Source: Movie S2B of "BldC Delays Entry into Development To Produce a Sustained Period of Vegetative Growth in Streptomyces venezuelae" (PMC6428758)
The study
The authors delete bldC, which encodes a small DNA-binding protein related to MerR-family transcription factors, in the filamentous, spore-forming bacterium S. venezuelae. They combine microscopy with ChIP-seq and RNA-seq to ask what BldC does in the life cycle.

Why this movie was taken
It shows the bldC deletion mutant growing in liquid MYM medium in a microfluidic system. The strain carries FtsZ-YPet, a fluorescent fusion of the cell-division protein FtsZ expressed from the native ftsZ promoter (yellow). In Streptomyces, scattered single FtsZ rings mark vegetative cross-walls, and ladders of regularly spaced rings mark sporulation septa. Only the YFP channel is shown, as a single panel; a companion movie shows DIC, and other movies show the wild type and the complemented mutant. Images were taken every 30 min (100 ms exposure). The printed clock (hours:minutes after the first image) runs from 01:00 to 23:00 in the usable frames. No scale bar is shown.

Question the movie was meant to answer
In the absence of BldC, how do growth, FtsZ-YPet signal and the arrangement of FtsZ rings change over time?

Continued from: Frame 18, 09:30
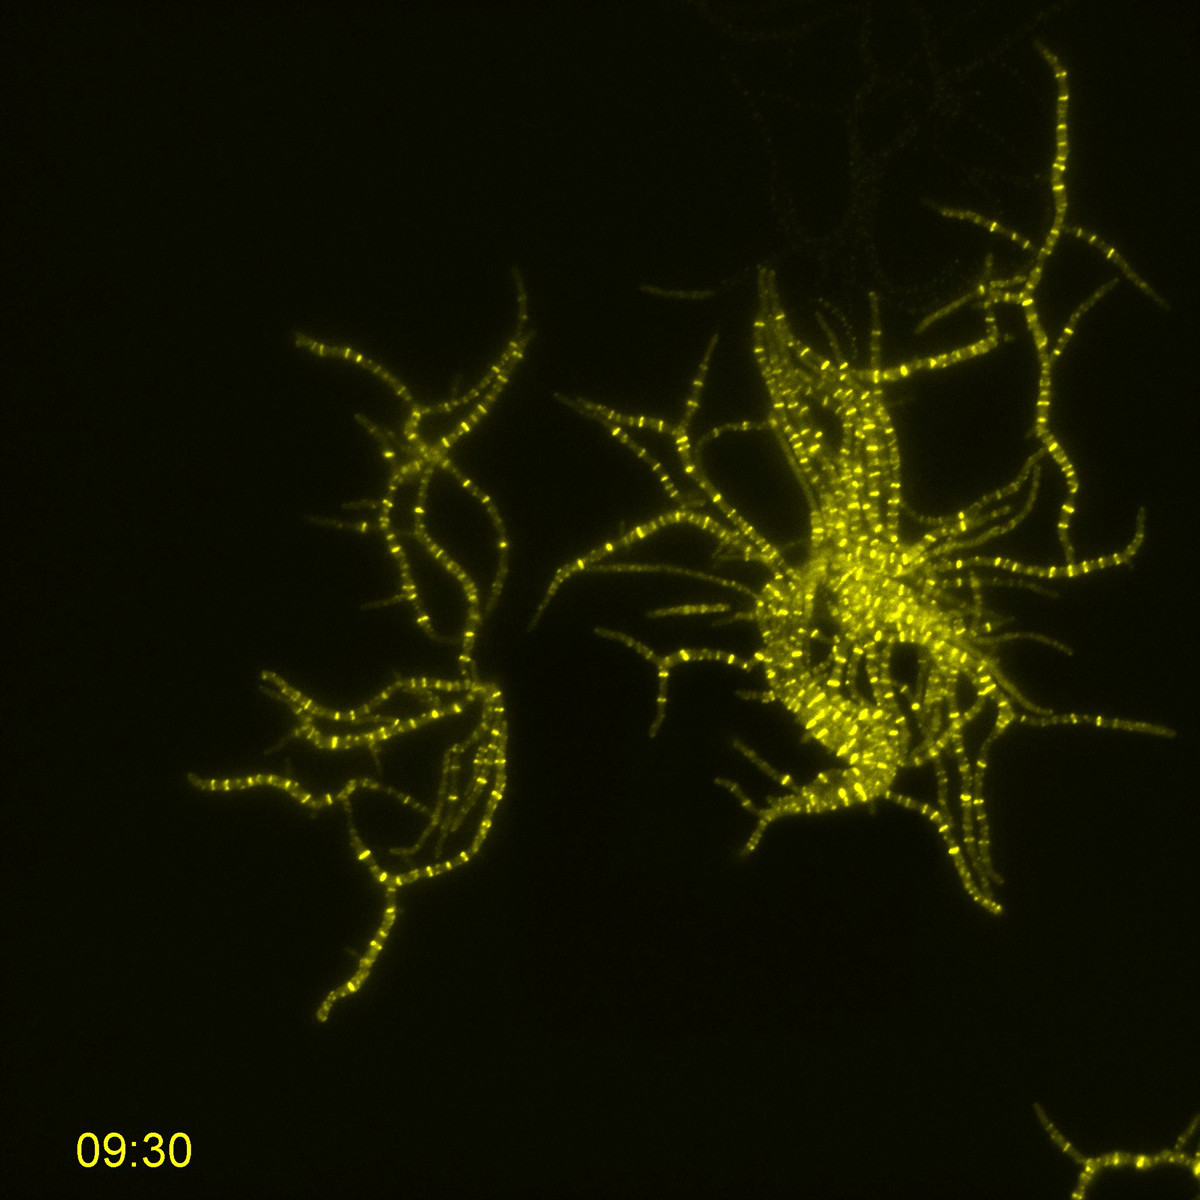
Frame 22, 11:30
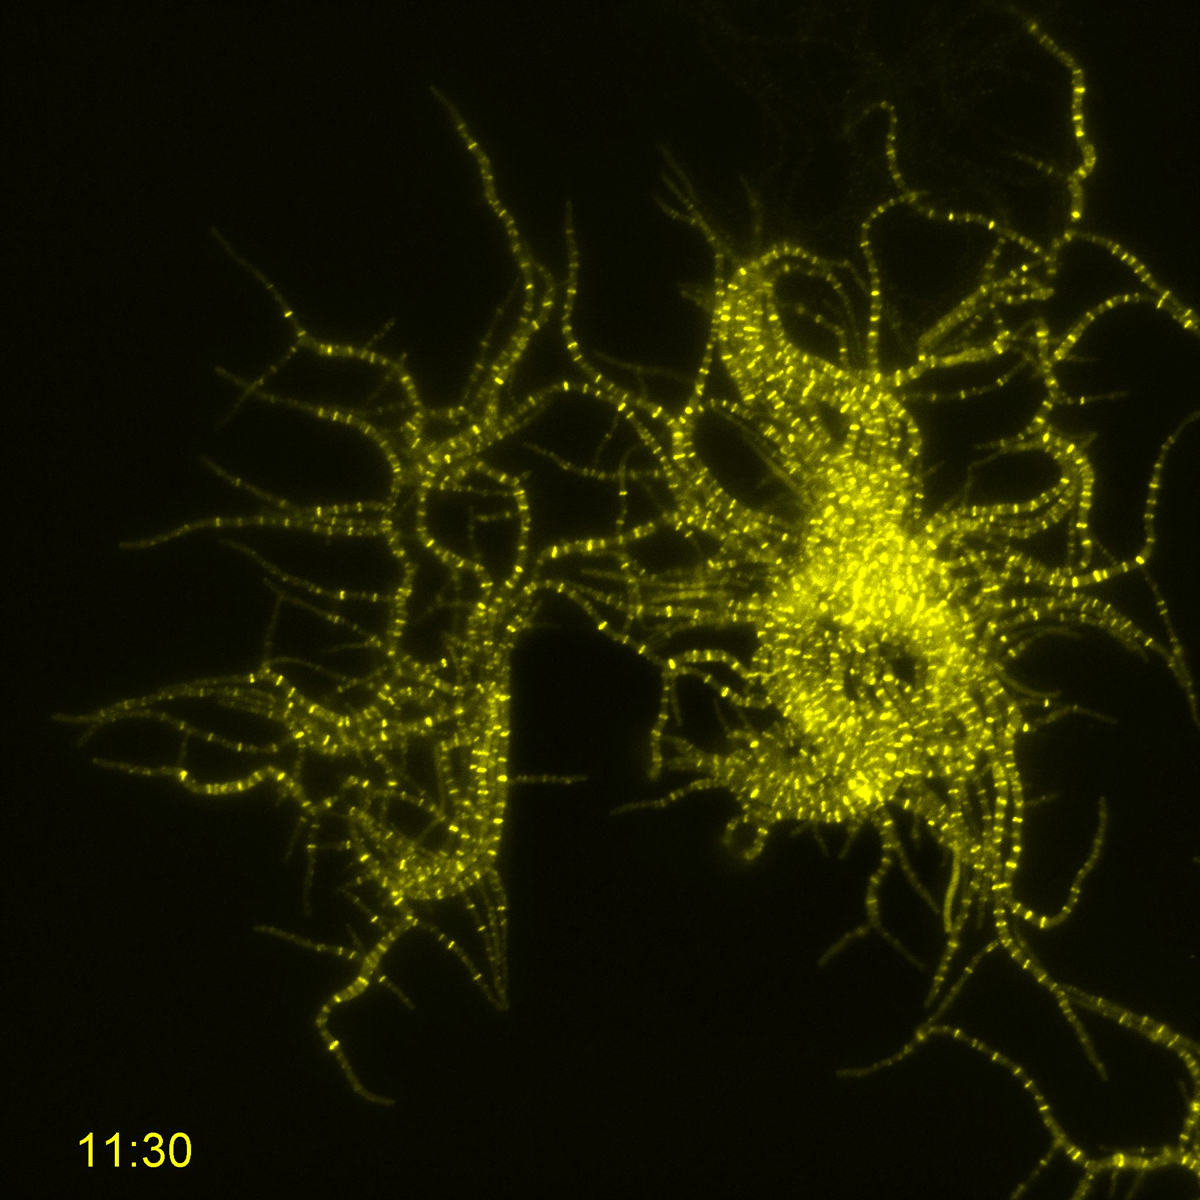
The mutant adds biomass ever faster, with new lateral branches multiplying tips while FtsZ keeps building rings behind them. On the outer side of the left-hand colony, stubs present at 09:30 become long, ring-bearing hyphae, and its uppermost arm extends steadily. Because each new branch adds a site of polar wall synthesis, probably with its own DivIVA focus, biomass rises steeply even at a modest speed per tip; the area covered nearly doubles in these two hours. Hyphae from the central colony reach the left-hand one by about 10:30 and keep growing past or alongside it, so contact does not stop them.

Ring number rises with hyphal length, suggesting continued FtsZ synthesis. The much brighter colony core mainly reflects stacked hyphae, so it is weak evidence for more FtsZ per cell. Older trunks carry long, close series of bands while separable outer hyphae have unequal rings and growing tips. Over the same two hours, in their own movies, the wild type and complemented strain go from sparse rings to bright, regular ladders running along whole hyphae. The mutant shows no such wave: its rings have accumulated gradually since the early hours.

One short branch on the central colony's left flank stays short and diffusely labelled as neighbours pass it, again suggesting local arrest.

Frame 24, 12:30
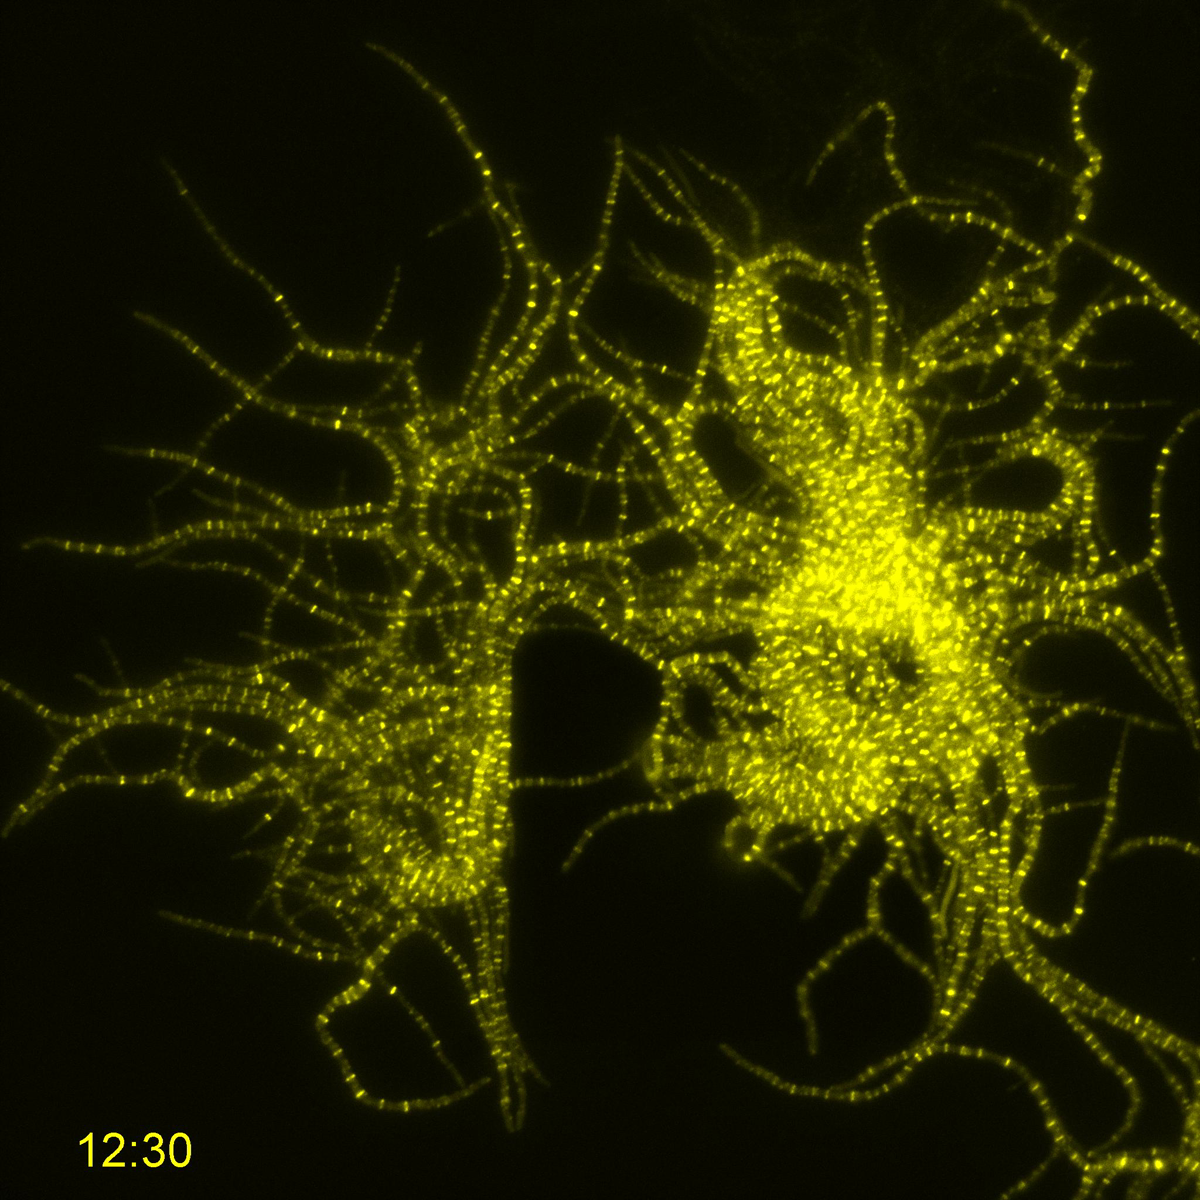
The mutant is still expanding: its tips advance at a nearly constant rate while FtsZ rings fill the wall they leave behind. The far-left hypha and the long arm curving away below the central colony each gain length steadily over both half-hours, suggesting that nutrients and wall precursors are not yet limiting at these tips. On this lower arm, new segments soon carry rings but the extreme tip stays free of strong ones. FtsZ assembly therefore follows elongation instead of replacing it, unlike wild-type sporulation septation, in which growth stops before ladders form [PMC8748795]. Along these outer hyphae rings are as dense as in the older arms hours ago, and about twice as dense as in wild-type vegetative hyphae before its ladders form. Frequent septation therefore seems built into growth here, rather than added at its end.

Branching also fills the gaps between older hyphae, and the two colonies interlace further. The central core's brighter area again mainly reflects stacking.

One hypha in the lower-right bundle holds smooth, nearly ring-free FtsZ-YPet throughout the hour. This could be unassembled FtsZ, perhaps in a failing or developmentally changing compartment, but it has not resolved into a ladder.

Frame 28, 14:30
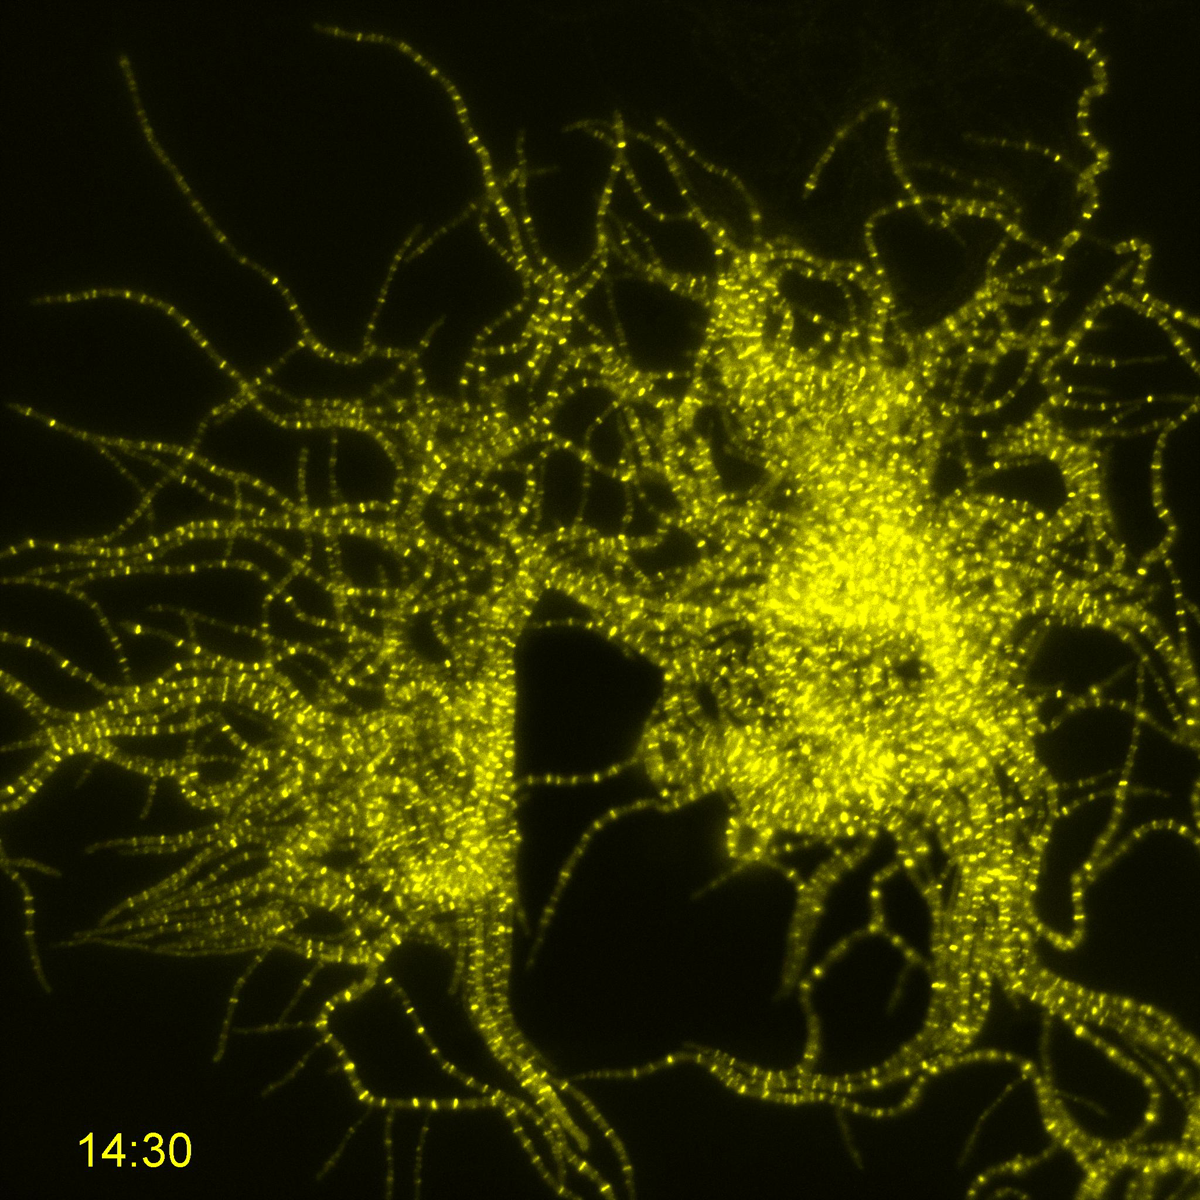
The mutant is starting to slow at its edge while its interior still branches. The two outermost upper-left tips and the far-left hypha advance less in each successive half-hour and are nearly stationary by 14:30. The uppermost of them has reached the chamber wall, seen in DIC, so it may be blocked, but the others slow in open space, so falling nutrients or a developmental stop is more likely for them.

Other long-septated hyphae are still sprouting. On the looped hypha below the left-hand colony, short side branches appear around 13:30 and lengthen through 14:30, although their parent already carries bright rings. Ring-bearing compartments can therefore remain competent for polar growth, so a dense row of rings does not by itself commit a hypha to sporulation. On the same colony's flank, a fan of nearly parallel branches grows outward and acquires fine rings within about an hour.

Behind the leading tip of the lower central arm, other hyphae extend alongside it, turning it into a bundle and making its rings look denser. The hooked hypha above the central colony barely lengthens yet keeps its rings, so a stalled tip need not lose its FtsZ structures, unlike those around 06:00. Ring density along single outer hyphae is much as before and brightness stays uneven.

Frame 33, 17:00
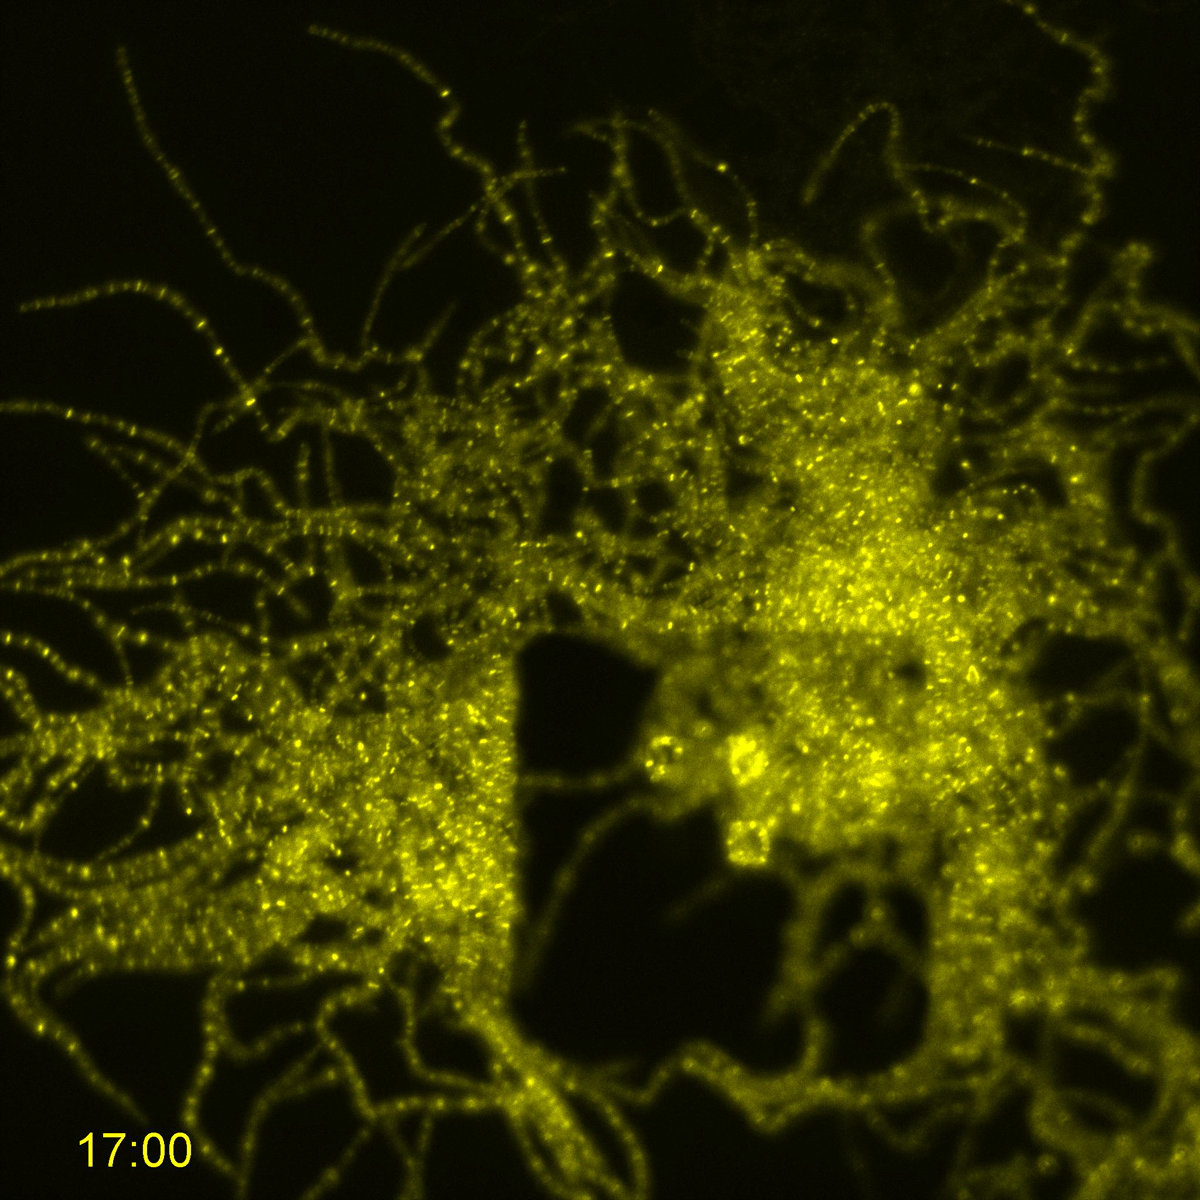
The mutant's outer growth has stopped, and its FtsZ-YPet passes its peak as hyphae begin to break into segments. The two longest upper-left hyphae, slow at 14:30, gain almost nothing after about 15:00. One bends sharply near its middle; in DIC the bend falls between straight segments, while its tip lies against the chamber wall, so both compression and yielding at a septum are likely. By 17:00 DIC shows many hyphae of the left-hand colony as zigzags of short rods, so many septa have become breaking points. Arrest is local: on the lower flank, the fan thickens into a broad bundle and side branches of the looped hypha run well beyond their 14:30 ends.

FtsZ-YPet is brightest around 15:00. Its strongest rings then dim by 16:00 while the mycelium is still sharp, perhaps because synthesis or assembly falls, though bleaching could contribute. In the fan, resolved at 16:00, separate parallel hyphae each carry transverse bars in series while DIC still shows them mostly smooth; these are probably division sites ahead of visible septa.

The mycelium over the central square of the chamber goes out of focus by 16:30, so its smooth signal cannot be read as ring disassembly. The round bright outlines are hyphae packed into small chamber features, not new FtsZ structures.

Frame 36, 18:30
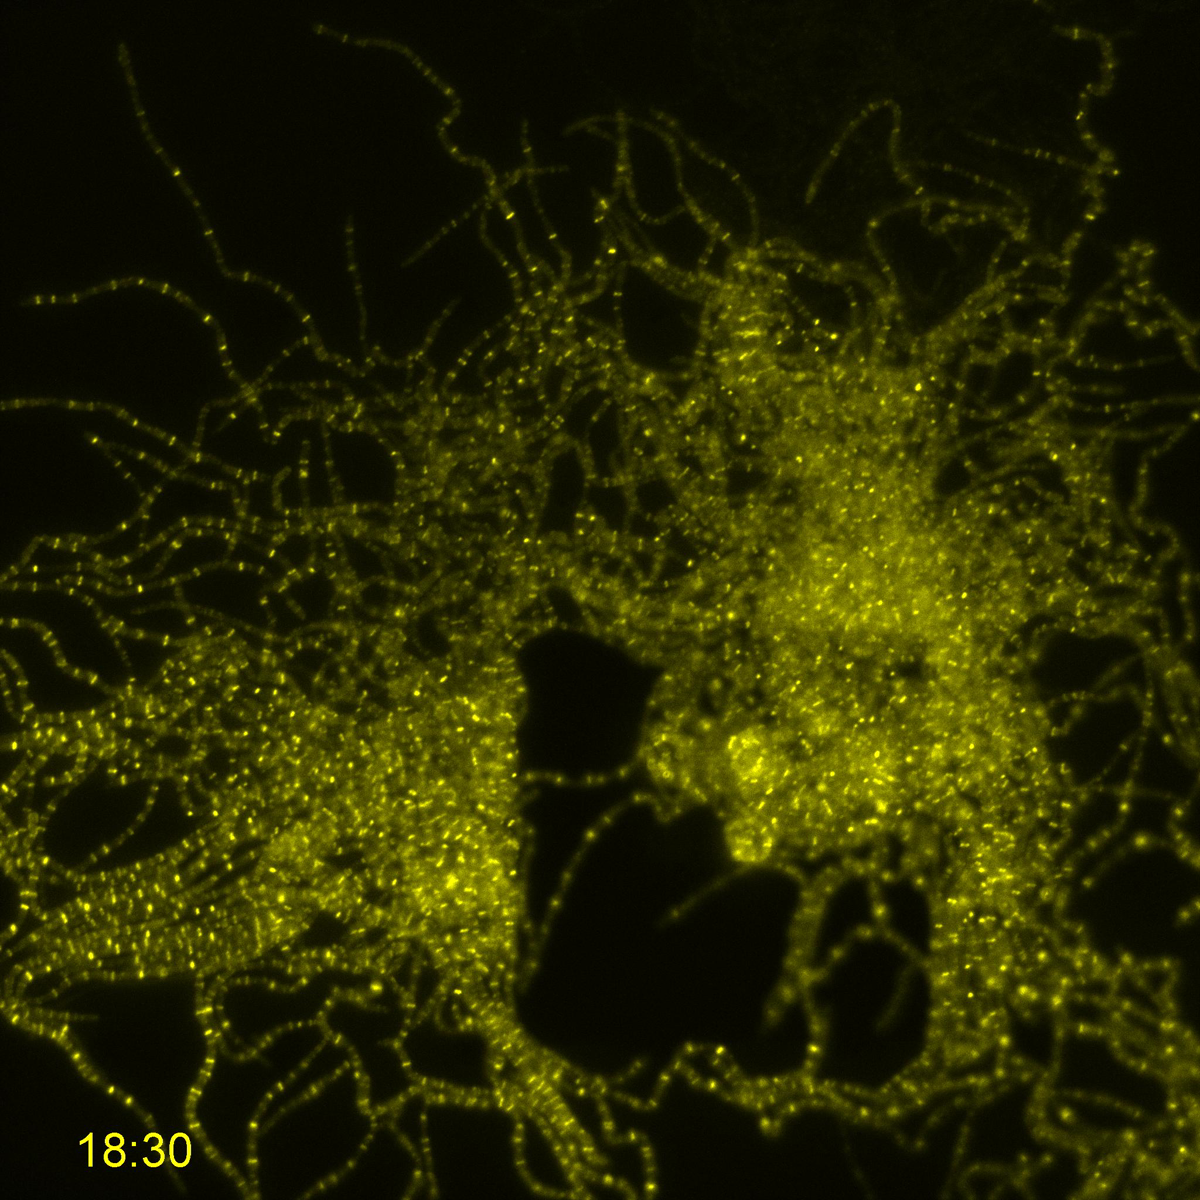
The mutant is now turning FtsZ bars into septa. Its exposed hyphae have stopped elongating: the upper-left and far-left tips are where they were at 17:00. One nearby hypha swings into a straighter position with little change in length, so this is movement rather than growth.

With focus recovered by 17:30, the lower-left bundle shows transverse bars in series along many neighbouring hyphae, as it already did when last sharp at 16:00, and they persist to 18:30. In DIC the same hyphae, mostly smooth at 16:00, now show rows of fine septa. The bars therefore mark real division sites, and septa become visible within about two and a half hours of clear bars. These are ladder-like arrays in hyphae that had still been growing at 16:00, though compartments are longer than wild-type prespores and ring brightness is less even.

Many outer hyphae still have unequal, more widely separated rings, and in DIC these too are jointed into straight segments, so division is widespread rather than confined to the bundle. The recovered focus shows that part of the apparent weakening at 17:00 was defocus, but rings have dimmed since 15:00. The diffuse core signal fades further, through FtsZ loss, recruitment into rings or bleaching.

